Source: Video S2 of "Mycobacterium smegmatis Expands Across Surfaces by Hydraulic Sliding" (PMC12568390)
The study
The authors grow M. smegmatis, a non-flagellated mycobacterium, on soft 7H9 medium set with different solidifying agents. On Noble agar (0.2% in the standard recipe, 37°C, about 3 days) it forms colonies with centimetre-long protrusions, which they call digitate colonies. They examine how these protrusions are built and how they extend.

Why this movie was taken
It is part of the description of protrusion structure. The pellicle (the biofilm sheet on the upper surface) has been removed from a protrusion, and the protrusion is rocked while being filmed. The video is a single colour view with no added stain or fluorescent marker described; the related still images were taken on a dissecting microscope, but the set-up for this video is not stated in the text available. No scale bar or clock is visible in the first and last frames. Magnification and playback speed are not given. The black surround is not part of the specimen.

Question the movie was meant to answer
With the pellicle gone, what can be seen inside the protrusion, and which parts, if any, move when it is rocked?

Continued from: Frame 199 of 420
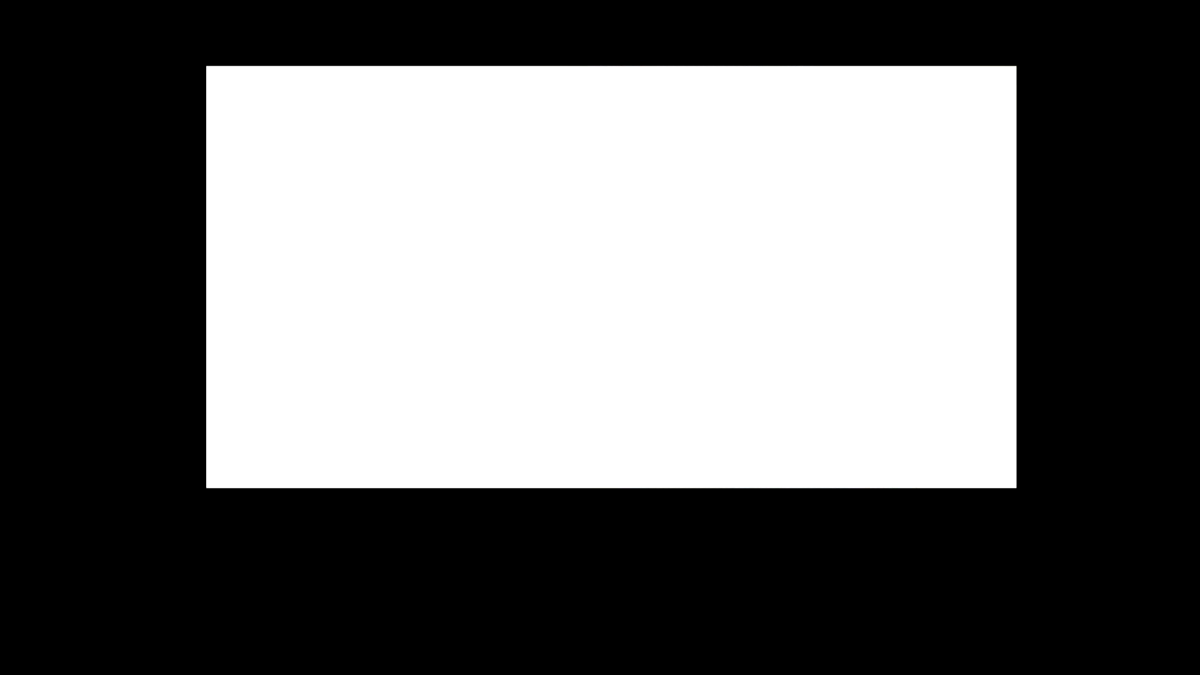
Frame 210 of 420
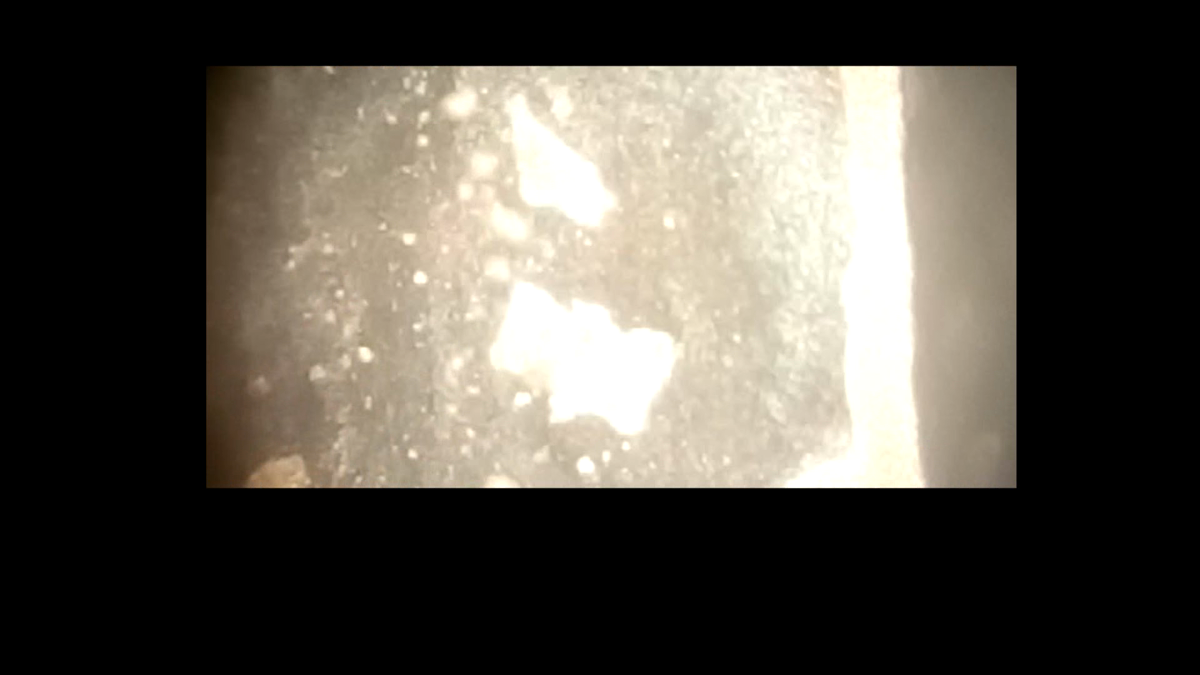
The same opened protrusion comes back into view with its contents at rest: no clump drifts or flows while the floor can be read. The two torn flakes, the rounded clumps beside them, the bright-edged wall with its inward lobe and the compact mass on the opposite side reappear in the arrangement described earlier. This removes the worry at frame 197 that another part might return, and supports reading the whiteout as glare. Small clumps on the side away from the wall keep their spacing from the moment they emerge, so they are settled, stuck or in still fluid; without a push, rest cannot separate these.

The flakes and wall stay near saturation after the floor has regained detail, as thick, densely packed cells would, although uneven lighting contributes. A grainy paler zone lines the wall's inner side, perhaps a thin cell layer grading onto the floor. The evidence for loose clumps is unchanged, but fixed references are back for the next swing.

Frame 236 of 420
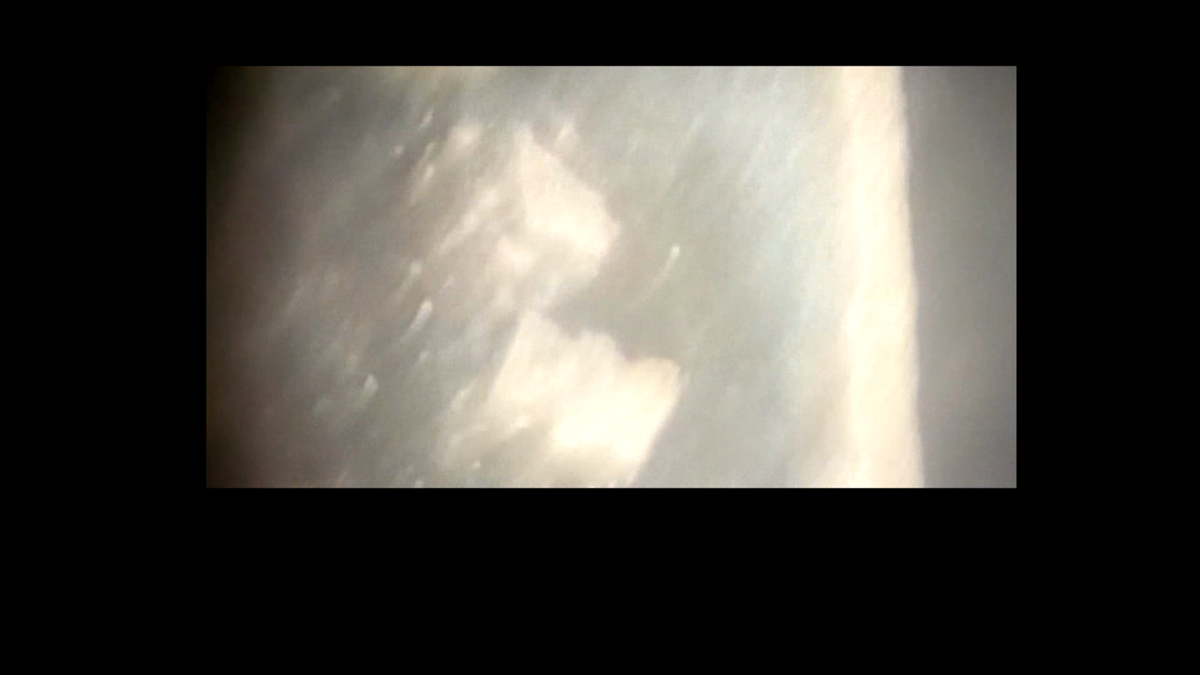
The contents of the opened protrusion stay mostly settled until a new swing carries them as one body, so this push adds no clear evidence of flow. While the view is steady, the flakes, rounded clumps and nearer wall keep their spacing. A few fine specks become visible between the flakes and then stay put. They could have drifted there, but the fall in glare could equally have revealed them, so they are only weak support for loose cells.

In the swing, the flakes, small clumps and a lone speck near the wall shift by similar amounts and smear the same way, as shared motion would produce. Small slippage would be hidden, and any clump released by fluid may show only once the swing stops.

The sharper, less saturated view shows a mottled larger flake with torn edges, which suits a cohesive biofilm scrap. It shows no clear oblique step, weakening my frame 172 suggestion of a crease; that division may have been a lighting effect.

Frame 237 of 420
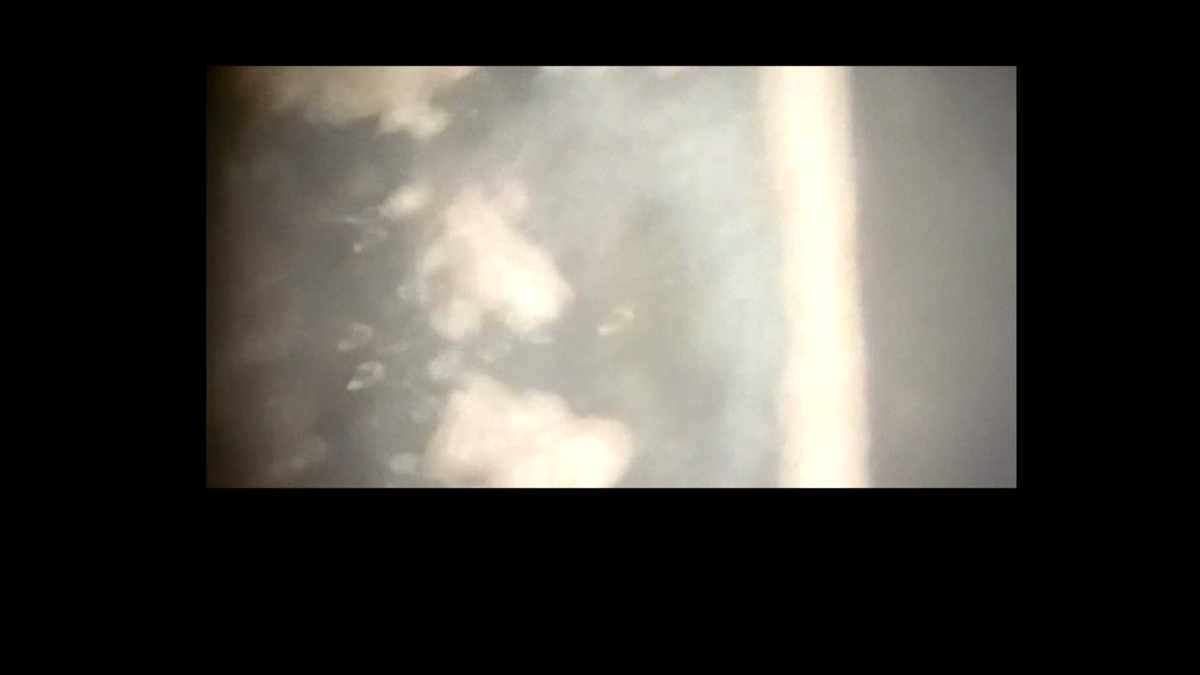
The opened protrusion is still swinging as one body, and no clump separates from its neighbours in this single-frame step. The two flakes, the small clumps beyond them and the lone speck near the wall all move in the same oblique direction by similar distances, and the wall shifts sideways with them. The speck and the clumps, on opposite sides of the flakes, also draw out into similar small loops. Fluid carrying loose cells would be unlikely to reproduce that path in both places, so the loops most likely record shared motion during exposure. The clumps may travel slightly farther than the flakes, but smearing or a depth difference could explain that.

The swing brings a large ragged mass into view beyond the triangular flake. It lies at the other end of the opened stretch from the compact rounded mass and the inward lobe, so it is a separate piece, probably remaining pellicle and the same mass that filled part of the opening frame. The nearer wall remains unbroken; its slight broadening is probably blur. Any delayed drift would have to show once the swing stops.

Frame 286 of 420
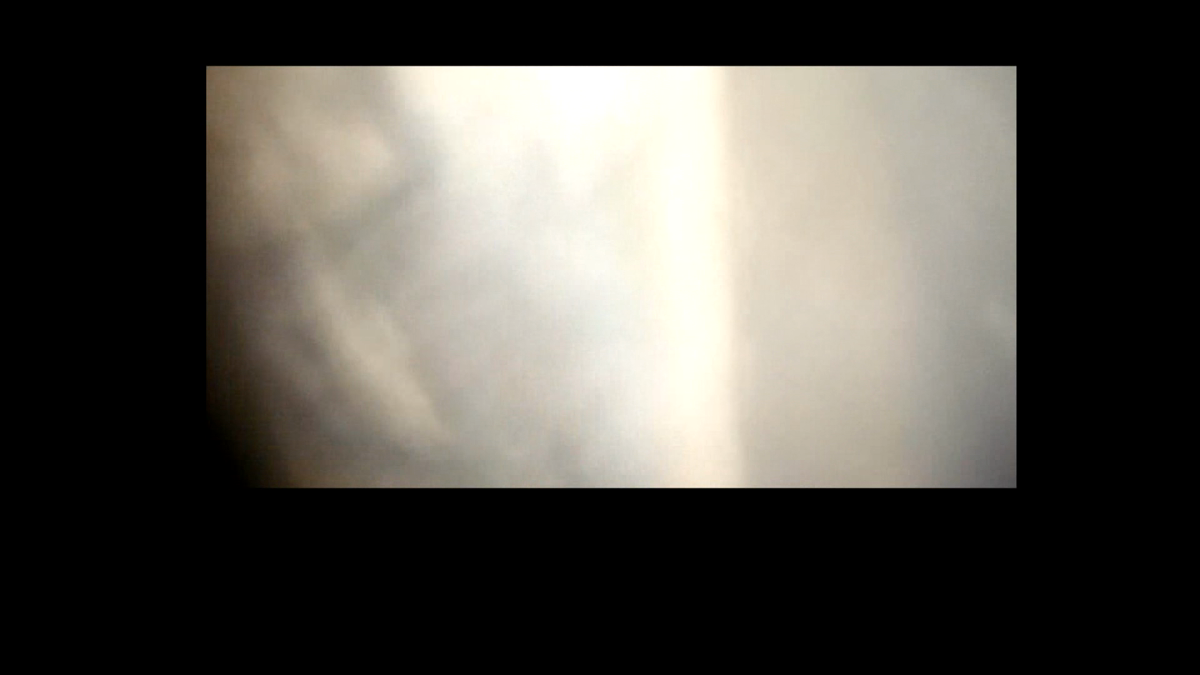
The opened protrusion now shows what is probably the torn front of its remaining pellicle, a cohesive sheet still joined to the wall. As the protrusion slides lengthwise through view, the ragged mass beyond the triangular flake widens into broad, pointed tongues of a continuous sheet that merges with the wall farther along. The tongues and the ragged part beside them keep their shape and spacing from the wall while briefly steady, as cells bound by matrix and waxy envelopes would. The open trough is therefore only the part where the roof came off. The inward lobe, on the far side of the flakes, may be a remnant of the same roof at the other end.

Later swings give no clear evidence of flow. When sharp specks appear on both sides of the wall, the wall and pellicle masses are out of focus, so the specks lie at another depth and cannot be counted as clumps released from inside. Glare and defocus then hide any slow drift.

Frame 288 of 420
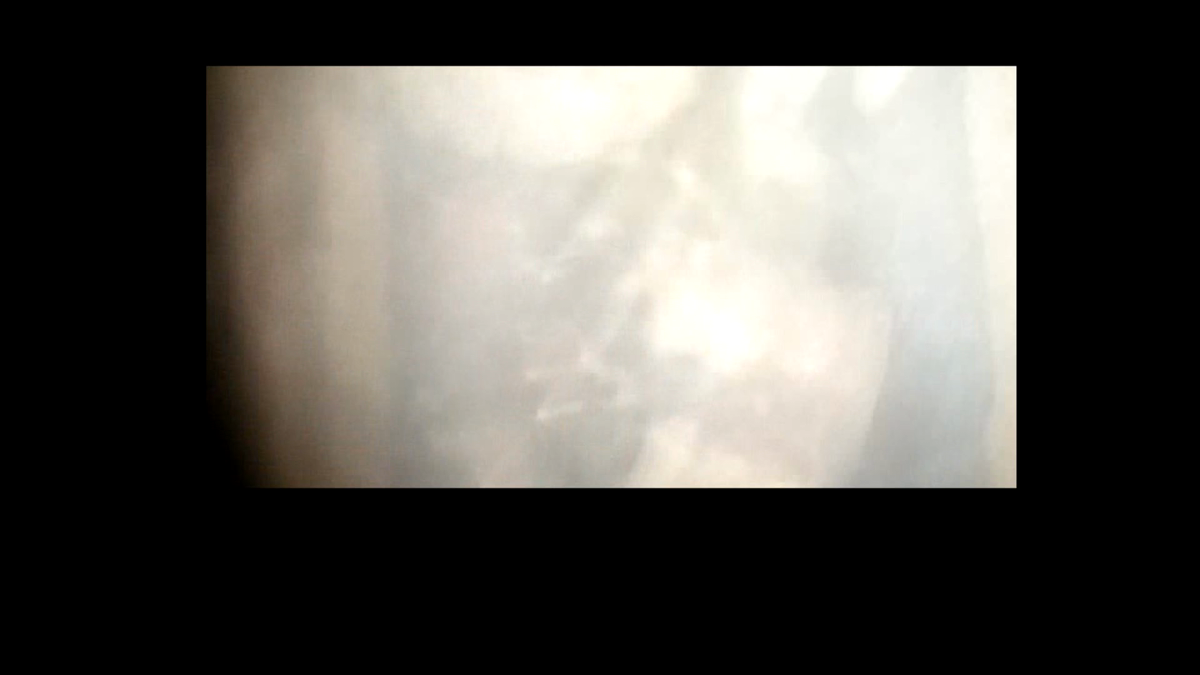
The protrusion's contents cannot be followed across this interval, so it gives no evidence that anything flowed or tore loose. The wall was already shifting sideways, and the next distinct image shows it displaced much farther in the same direction, with the opposite wall, pale lobes and the ragged sheet brought into view. A fast rocking swing would do this, as in earlier swings that crossed much of the trough within a frame or two. A dropped image could add to it, but a break in the recording isn't needed.

The smeared pale lobes are probably the same torn flakes, with the edge of the pellicle sheet beyond them. Small clumps lie beside the largest lobe, several drawn out into short oblique strokes. These could be loose clumps moving, but shared motion during exposure would streak them too, and a single blurred frame can't separate the two. If the wall and lobes hold still in coming frames, these clumps would offer a useful test of whether the interior still flows.

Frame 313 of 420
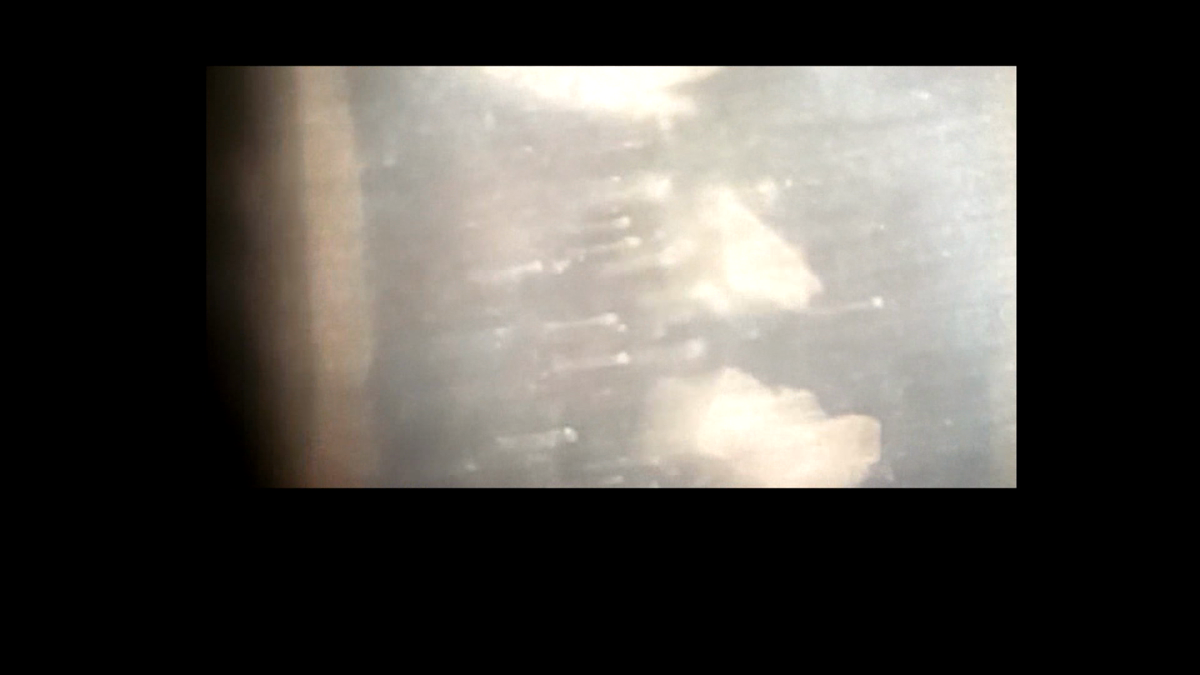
The suspension streams again through the opened protrusion, toward the inward lobe's end, over a floor where the larger pieces stay put. While the view is nearly steady, the granular wall and both torn flakes keep their spacing, but a bright clump comes out from the lower edge of the triangular flake, crosses the gap within about ten frames and vanishes at the notched margin of the flake below, probably slipping under or over it. Small clumps on the far side of the rounded ones travel the same way, some passing fixed clumps and some closing up against them. Fine specks across the middle of the trough drift with them at nearly one percent of its width per frame. One common direction beside motionless neighbours is what a current would produce; shared motion or parallax would not spare the flakes. Most rounded clumps hold their places, probably stuck or grounded.

The final sideways swing streaks clumps and flakes together, so those tracks don't show flow. The return of the familiar flakes makes another part of the protrusion an unlikely explanation for the sudden change of view at frame 288.

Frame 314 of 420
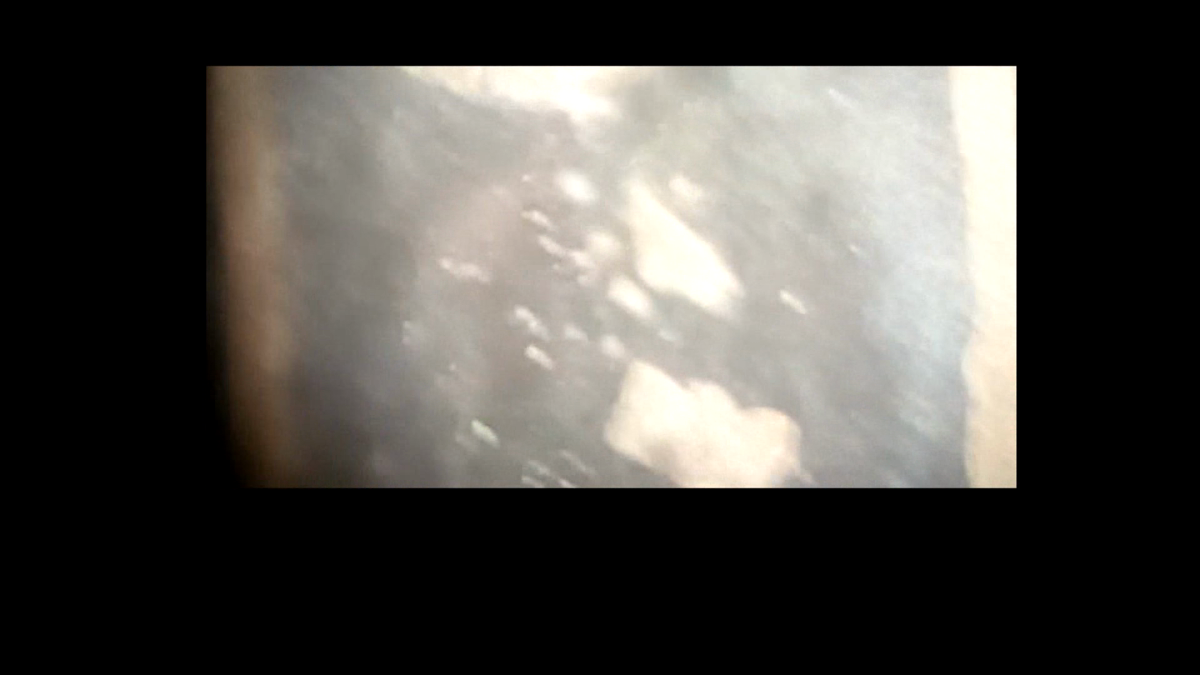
The opened protrusion swings as one body in this single-frame step, so no further clump transport is added to that seen by frame 313. Both torn flakes, the rounded clumps between them, the lone clump beyond the triangular flake's tip and the near wall's inner edge all shift sideways by almost the same distance. Their short streaks turn from nearly level to oblique together, on both sides of the flakes, as a change in the rocking direction would produce. Fluid could lag or slosh behind such a swing, but one frame is too brief to reveal the slow drift seen earlier.

The swing also brings the opposite wall into view as a dense, continuous band with a slightly uneven inner margin. Both walls now enclose the thinner floor, with the flakes standing clear of each, so the flakes are not held in place by a visible bridge to either wall; they are probably stuck to the floor or grounded in shallow fluid.

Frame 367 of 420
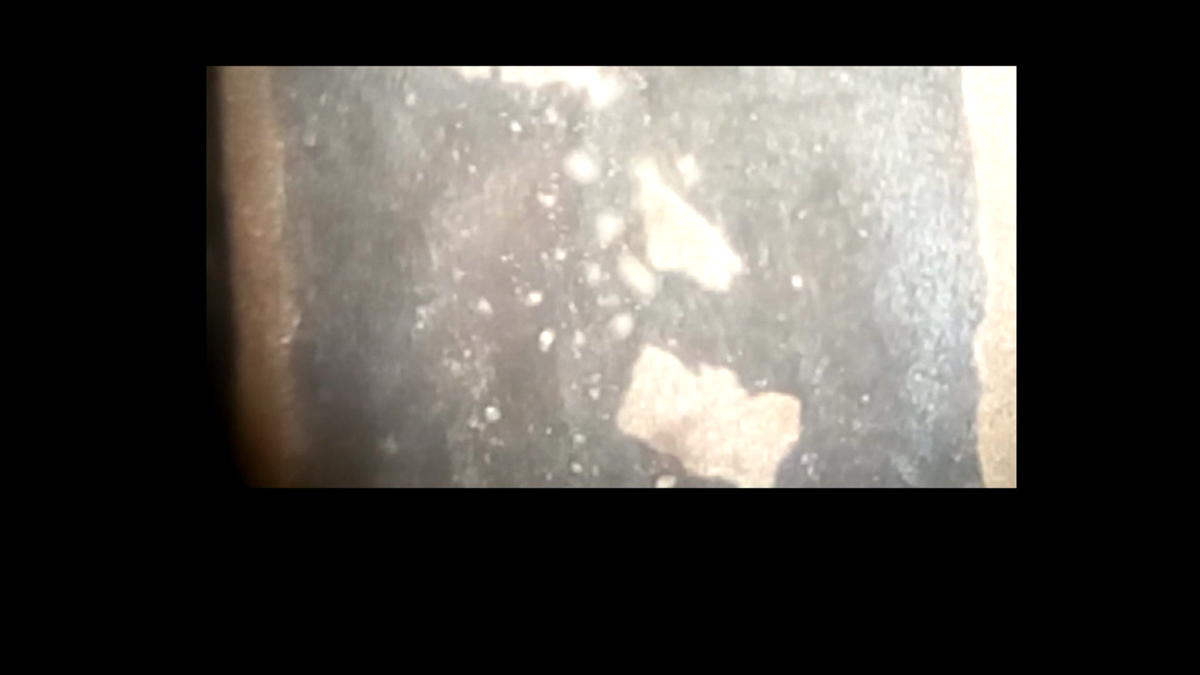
The suspension keeps flowing along the opened protrusion after the swing and slows steadily, as sloshing in a shallow channel would die away. With both walls and both torn flakes sharp and steady apart from a slight shared drift, fine specks come out from beneath or beside the triangular flake, cross the gap and gather along the notched edge of the flake below, where most fade from view. Others stream past the rounded clumps. All follow the protrusion's long axis toward the inward lobe's end, the direction seen by frame 313. Their speed falls from about 0.4% of the trough's width per frame to about 0.1%, and it is lowest near the walls. Glints from a moving surface could mimic some specks, but not a common direction with a smooth decline.

The larger rounded clumps and the lone clump beyond the flake's tip keep their spacing, so they are probably stuck or grounded, and the grain of the floor stays still beneath the passing specks. The walls show no slumping, as cohesive packed cells would behave.

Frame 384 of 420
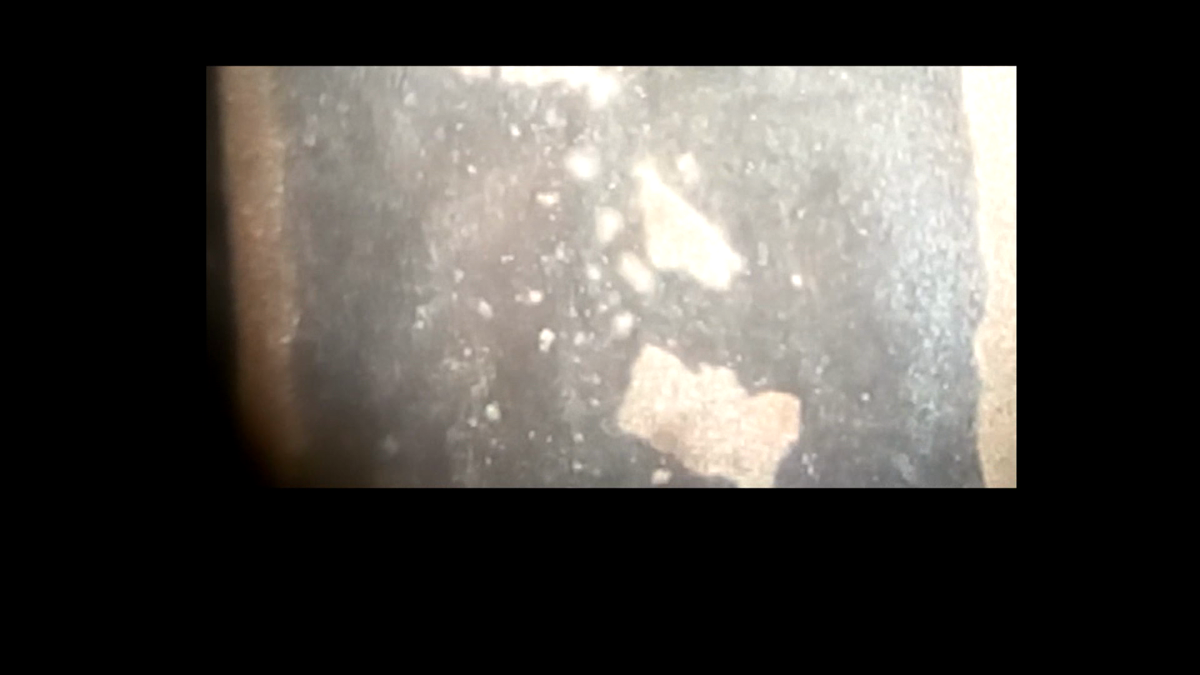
The flow in the opened protrusion has nearly run down: the fine specks still creep toward the inward lobe's end at first, far more slowly than by frame 313, and by the end no drift can be resolved. Both walls and both torn flakes hold almost exactly the same places, as do most rounded clumps between the flakes and the lone clump beyond the triangular flake's tip. With those references so steady, shared motion can't account for the changes among the smallest pieces: a short row of fine specks on the open-floor side of the rounded clumps thins out, and a closely spaced pair next to those clumps changes arrangement.

The coarse pieces' stillness suggests they are stuck or grounded. The bacteria lack flagella, so this last drift is residual flow or settling after the rocking rather than swimming, and its fading without a new push supports that. Flickering glints could add to the smallest changes.

